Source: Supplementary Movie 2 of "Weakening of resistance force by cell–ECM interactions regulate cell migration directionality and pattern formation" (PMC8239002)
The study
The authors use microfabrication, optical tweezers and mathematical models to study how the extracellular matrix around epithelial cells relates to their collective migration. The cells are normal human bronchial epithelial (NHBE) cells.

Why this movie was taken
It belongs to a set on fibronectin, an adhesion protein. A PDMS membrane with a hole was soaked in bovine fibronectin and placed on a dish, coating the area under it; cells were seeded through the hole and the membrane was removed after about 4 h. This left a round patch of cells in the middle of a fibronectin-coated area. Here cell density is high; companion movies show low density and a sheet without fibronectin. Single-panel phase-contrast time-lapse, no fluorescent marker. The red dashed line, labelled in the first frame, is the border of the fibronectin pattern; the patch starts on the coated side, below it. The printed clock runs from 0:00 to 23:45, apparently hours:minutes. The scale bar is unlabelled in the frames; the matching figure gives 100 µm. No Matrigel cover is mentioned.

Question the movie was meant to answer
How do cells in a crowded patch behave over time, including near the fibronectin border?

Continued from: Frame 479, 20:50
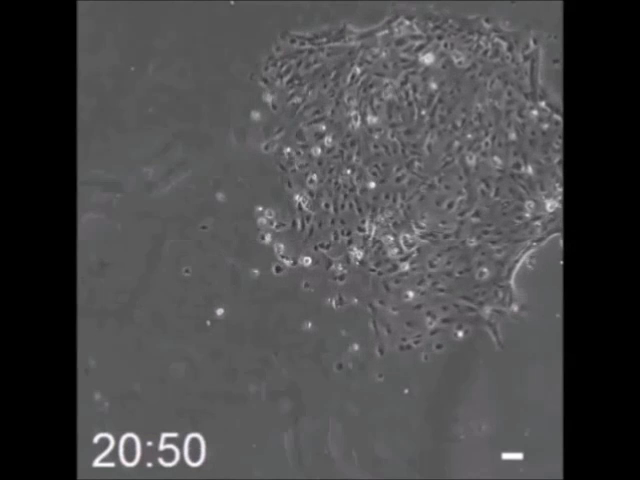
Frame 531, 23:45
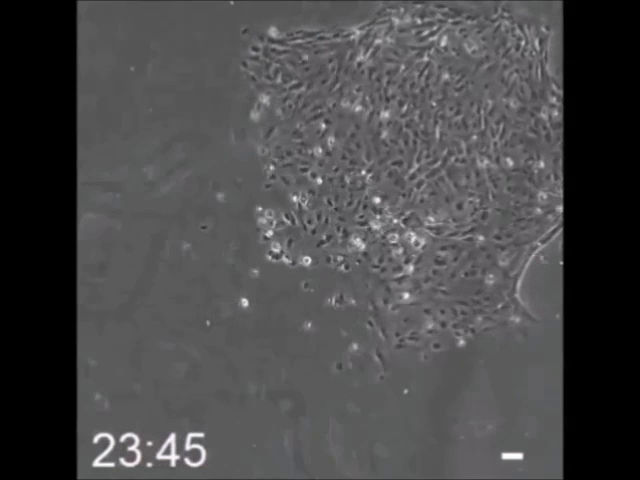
The sheet is now being drawn out between a spreading front and a nearly anchored rear, so it no longer travels as one body. Its central front gained about 50 µm and its corner-side end 50 to 70 µm, so both lie roughly 90 to 100 µm past the fibronectin border, close to where the view ends. The opposite-flank part instead spread sideways by over 150 µm and advanced hardly at all, staying within about 40 µm of the border for some five hours. Its cells lie parallel to it in tight rows. The border may guide these cells without stopping the sheet, though tension along the row would also keep it straight.

Many interior bodies moved roughly 60 to 110 µm toward the border and corner flank, but those along the opposite flank hardly shifted. From about 22:15, central cells lengthened and aligned on a slant, consistent with stretching. The rear's thick protrusion withdrew early, while the corner-flank's bright concave edge grew longer and straighter, still ending in a thin tail, as expected of contractile tension between anchorages.

One stranded cell crawled about 120 µm toward the island, mostly after 21:45. The lone cell off the opposite flank has kept its place since the start.

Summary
A crowded sheet of bronchial cells moves by gripping the dish and holding its neighbours, probably through integrins and cadherins, so force and direction are shared. Until about 4:40 the island mainly spread: from the first 40 minutes its interior dilated evenly, most strongly in the crowded middle, and its area grew by roughly 45%. Relief of crowding explains this better than pulling by the rim, and it went on after the one clear leader stalled at 3:55.

From about 5:20 spreading stopped and the island travelled largely as one body, at up to 50 µm/h, on a steady slant between the border and the corner flank. Its rear closed on its front, shrinking the area by almost a tenth by 10:10, and it shed cells that failed to follow. Corners extended and collapsed repeatedly, probably as adhesions yielded to tension. From about 14:10 the front outpaced the rear and the sheet spread again; it slowed to about 20 µm/h as the rear nearly stopped. Its corner flank reached the edge of the view by about 17:30.

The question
The movie answers this partly. Crowded cells first spread, then migrate together in a persistent direction, abandoning some of their original ground (compare 0:00, 6:00, 11:50 and 23:45).

The border doesn't confine them. Dish specks keep their positions, so the line can be carried forward from 0:00. The central front crossed it at about 18:00 to 19:15 without slowing and lay about 100 µm beyond it by the end. The opposite-flank part stopped within about 40 µm of it, its cells aligned along it for some five hours. That could be weak guidance, or tension along a straight edge. The companion sheet without fibronectin also crossed its membrane's former edge, centre first, by about 14:30. The true protein edge may be diffuse, and cells may lay down their own matrix.

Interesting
A round island on apparently uniform coating became directional, leaving bare coated ground behind (5:20 to 23:45). Large round MDCK colonies were reported to expand evenly over six hours (PMC7850623). The companion sheet without fibronectin spread only about 5%, yet it then drifted in a similar direction and shed cells behind it. So a gradient in the coating isn't needed; spontaneous alignment or a cue from handling would fit. I'm confident of the motion, not the cause. Replicates in different orientations, with traction microscopy, would separate these.

The corner flank built a smooth, bright, concave edge from about 15:15 that lengthened to 23:45. It may be a contractile actomyosin cable between anchored ends; keratinocyte sheets build such cables around non-adhesive gaps (PMC4309897). I'm moderately sure it carries tension, less so about a cable. Actin and myosin imaging, laser cutting and myosin inhibition would test it.

Stranded cells moved in differing directions or stayed put, and re-formed contacts mostly broke (6:00 to 14:10). Contact may align and sustain migration, though weak or dying cells may simply be left behind. I'm moderately sure. Tracking viable single cells, and blocking E-cadherin in the sheet, would help.

